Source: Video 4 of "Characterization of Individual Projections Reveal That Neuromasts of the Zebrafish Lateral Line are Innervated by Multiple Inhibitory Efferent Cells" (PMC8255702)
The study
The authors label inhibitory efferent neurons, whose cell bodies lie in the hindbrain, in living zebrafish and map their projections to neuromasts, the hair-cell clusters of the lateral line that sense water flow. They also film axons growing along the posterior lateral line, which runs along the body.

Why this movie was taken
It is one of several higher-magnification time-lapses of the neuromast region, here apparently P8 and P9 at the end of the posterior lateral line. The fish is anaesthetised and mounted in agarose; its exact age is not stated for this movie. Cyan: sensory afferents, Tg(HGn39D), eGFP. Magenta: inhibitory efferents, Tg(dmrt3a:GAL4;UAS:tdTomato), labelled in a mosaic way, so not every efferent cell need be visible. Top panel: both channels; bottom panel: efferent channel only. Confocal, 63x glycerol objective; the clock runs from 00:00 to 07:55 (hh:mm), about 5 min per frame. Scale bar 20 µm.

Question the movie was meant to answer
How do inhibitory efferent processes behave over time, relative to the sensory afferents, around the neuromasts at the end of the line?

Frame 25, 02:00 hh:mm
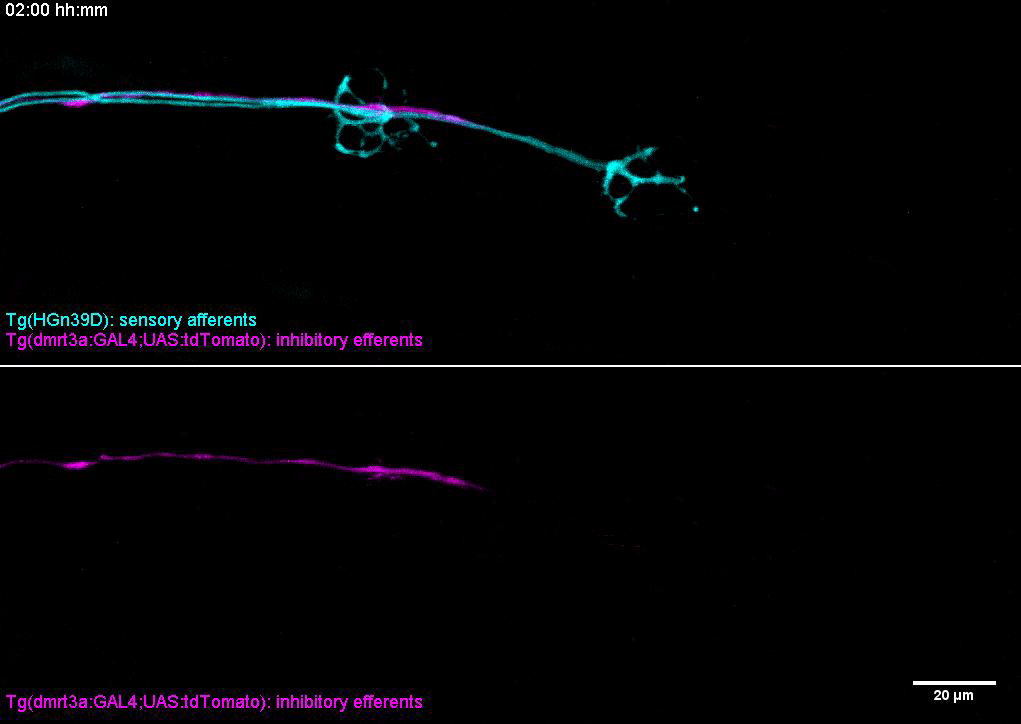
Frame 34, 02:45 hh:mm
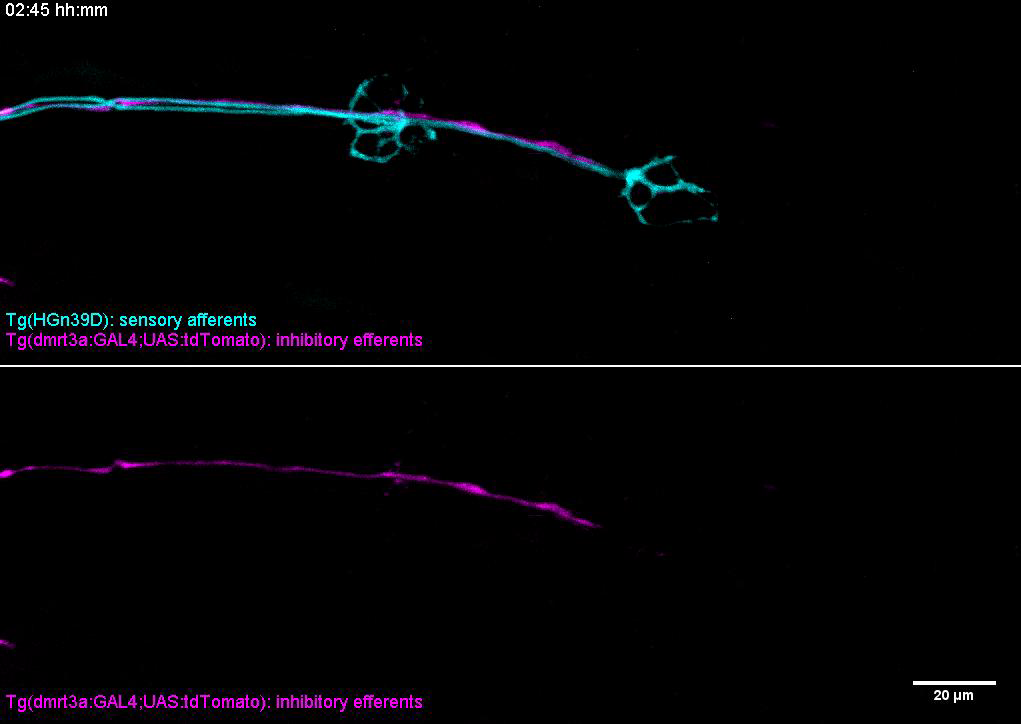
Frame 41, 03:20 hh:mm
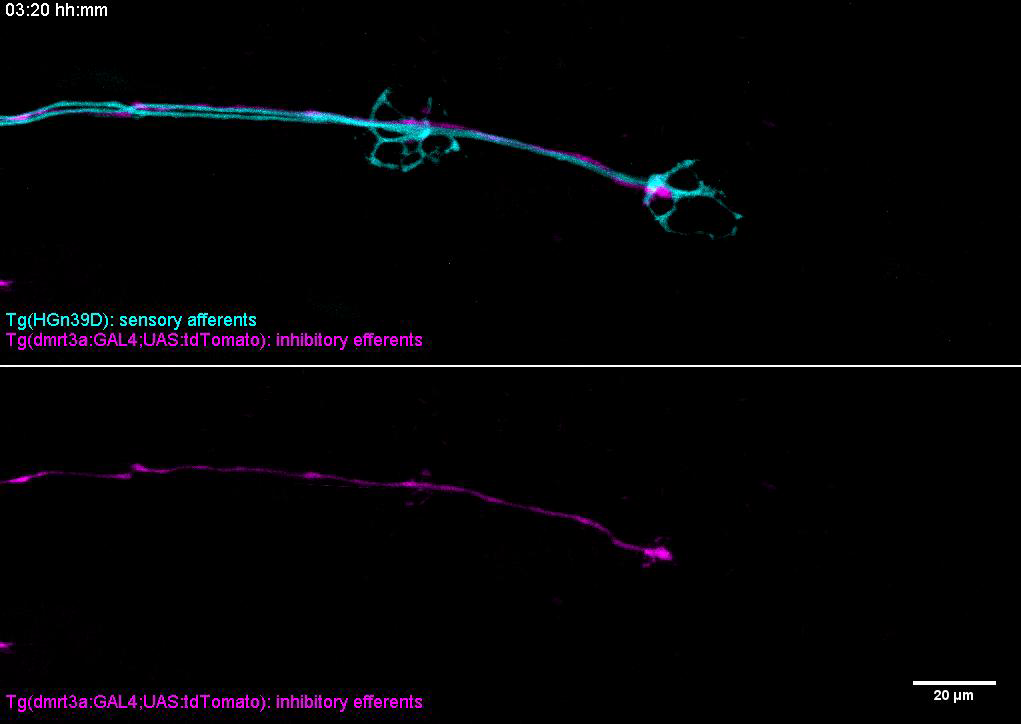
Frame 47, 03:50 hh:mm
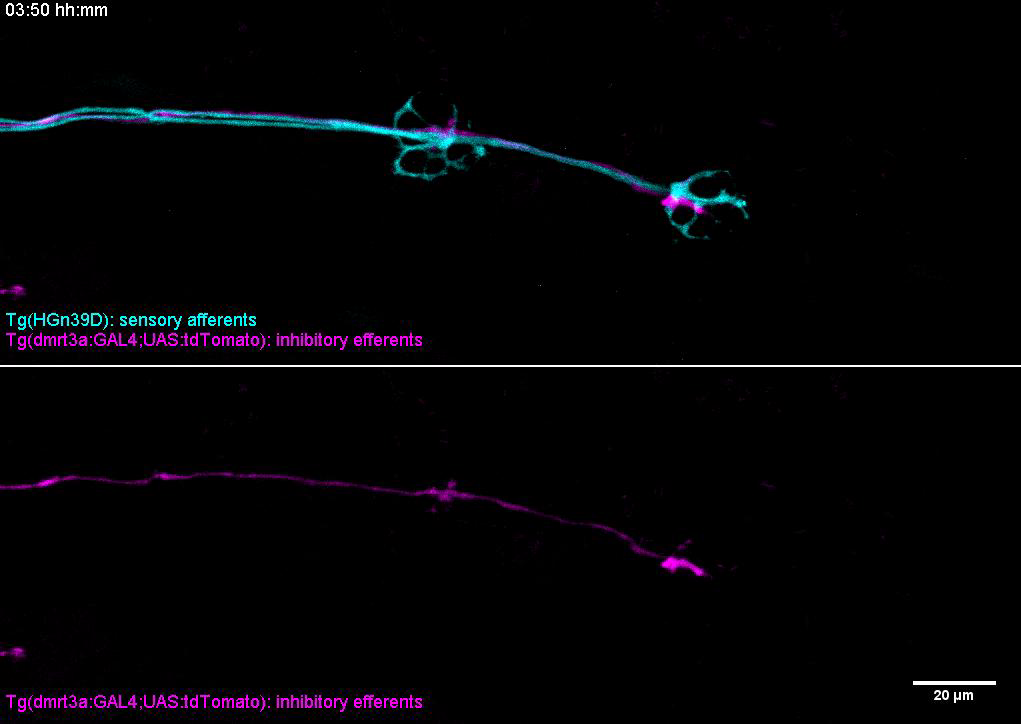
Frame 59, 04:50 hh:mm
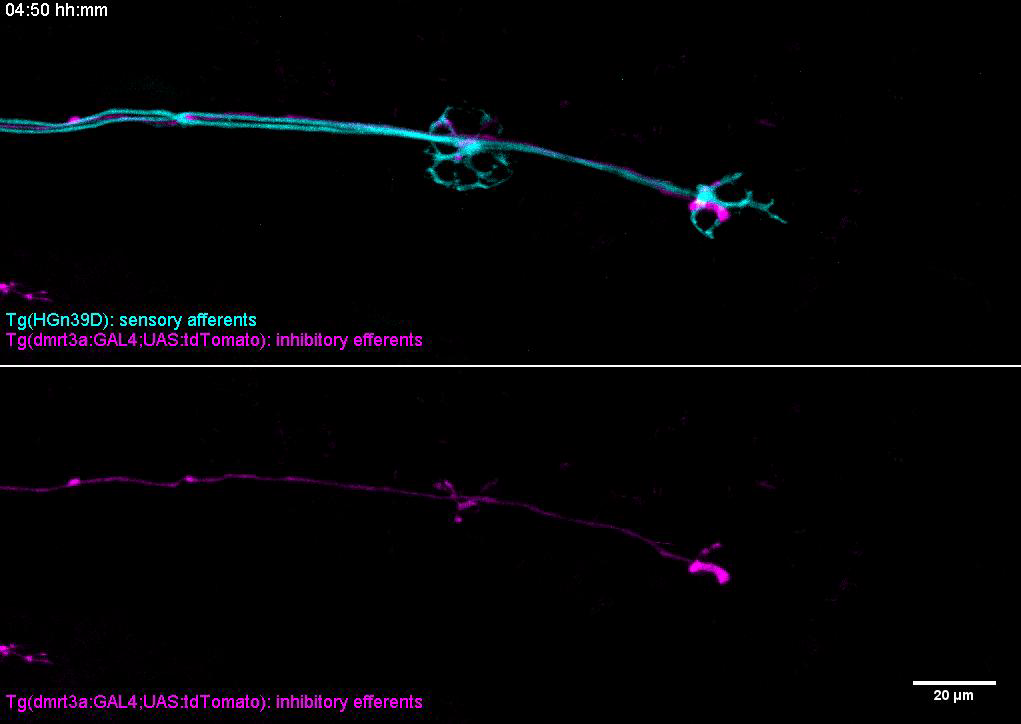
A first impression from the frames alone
Collaterals at the bypassed neuromast sprout where the leading tip had slowed and thickened. Seen: between about 01:20 and 02:00 the tip slows while crossing the first arbor's base, and the thickest tdTomato stretch lies there at 01:35-02:00. Short side processes appear at that stretch by 02:15-02:45, while the tip is still travelling. They grow and multiply after about 04:10, once the tip has entered the last neuromast. No lasting side branches form on the roughly 50 µm of nerve before the first neuromast. Established: in cultured cortical neurons, places where growth cones pause can later become interstitial branch points. Inference: the growth cone may leave a branch-competent patch at a target it passes, and later outgrowth may depend on arrival at the last target or on slow local cues. One axon cannot separate pause memory from hair-cell or support-cell cues acting on the shaft.

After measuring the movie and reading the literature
Passing nerve fibre branches at sense organs, as reported
Growing efferent axons branched at the lateral-line sense organ in all four close-up movies, while six stalls elsewhere on the nerve left no branch, so a pause alone does not mark a branch site; the source paper already reports where and when these branches form.

What could not be tested comes first: no movie perturbs a cue or shows the cytoskeleton, so the cause of branching is open. One test came out partly against my reading: in Video 3 the bright tip seems to stop at the neuromast exit, and a branch is clear there hours later.

In the main movie an inhibitory efferent axon passes neuromast P8 and ends in P9. Side branches form at P8 and not lastingly on the nerve before it. They start earlier than the first reader stated: nubs are visible at 01:40-01:55, as the tip leaves the arbor. They stay small for about two hours and rise sharply from about 04:10, roughly an hour after the tip enters P9.

The slowing is not robust. In 25-minute windows the tip crosses P8 at 40-46 µm/h, against a mean of 40.6. Two of four thresholds make P8 slower than its neighbours, but the branchless last stretch is as slow or slower. The thick zone travels with the tip; it is widest at P8 during the tip's journey, but a site nearer the left edge is as wide and stays bare.

The other movies test the idea. Video 2 has five slow episodes, none at its branch site, which the tip crossed faster than average. Video 5 has one stall of about 96 minutes beside a bright swelling. None of these six left a lasting branch where it occurred, while the same measure detected the neuromast branch in both movies. One Video 2 stall is only about 17-25 µm past its branch, so a shared neuromast cue that slows tips and induces branches is not excluded. Follow-up after the stalls was limited to hours.

Branches appeared at the neuromast in 4 of 4 close-up movies. But a neuromast is not sufficient: Fig. 7A shows an efferent skipping P2, and Fig. 3E an uninnervated neuromast. So what is seen is that branching goes with neuromast exits and that a pause alone is not enough, in the few axons filmed. A local cue is inferred.

Arrival at the last target is not generally required, since Video 2's branch grew while its tip was travelling.

The source paper already states where bifurcation occurs, that it may come hours late, that neuromast cues may explain this, and that P8 and P9 lack the delay, citing this movie. Related work shows target-restricted motor collaterals and specific nerve exit points in regeneration. Only the small negative result on stalls is added.

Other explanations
1. Pause memory alone: about 0.05. For: Video 3's apparent stall at its later branch site; thick P8 stretch. Against: 6 of 6 stalls elsewhere stayed bare; no clear stall at the branch site in Videos 2 and 4.
2. Pause plus a neuromast cue, or one cue causing both: about 0.3, not excluded; Video 3, and loosely Video 2, fit.
3. Late outgrowth gated by arrival at the last target: about 0.1. For: P8 signal rises about 1 h after P9 entry in 1 axon. Against: in Video 2 strong outgrowth (frames 54-72) happens while the tip is still travelling.
4. Intrinsic selection of targets by each efferent: about 0.3 as an added factor, since some neuromasts are skipped.
5. Drift or focus artefact: about 0.05 for the branches; higher for the exact size of the late rise, since drift speeds up after about frame 31.
6. Apparent slowing as a threshold effect of the faint tip: about 0.7.

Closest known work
PMC8255702 (source, opened; nearest): same branch site, same immediate or delayed branching, same proposed neuromast cue. Left as new: only the unreported check of stall positions, a negative result from a few movies.
PMC3549987 (abstract and passages opened): zebrafish motor axon collaterals limited to the synaptic target field, with early protrusions destabilised until navigation ends. Same principle; different neuron, and P8 nubs form before the tip arrives at P9.
PMC12848573 (passages opened): regenerating lateral-line afferents leave the nerve at specific gaps, with col18a1a-expressing Schwann cells at exit points; a leader passes and a follower enters 6 h later. Same exit-point logic; differs in regeneration, afferents, and a follower axon rather than a collateral.
Cortical-culture work on pausing and branching: recalled only; search did not return it, so it is a lead.

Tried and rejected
Left-to-right contiguous tip tracking failed on dim shaft; replaced by right-to-left run detection at four thresholds (threshold 15 gave false tips at frames 17-18). My first draft called the opening of Video 4 a stall; by the half-mean criterion it is not (23.8 µm/h in the first window; the tip was still for only about 20 min), so it is no longer counted. Video 3 lower-panel crop missed the branch; the upper panel shows it. Video 3 gave only a visual kymograph because background and overlapping processes hide the tip. Video 5 positions after frame 31 are the crop edge, not a stall. Video 1 cannot resolve collaterals.

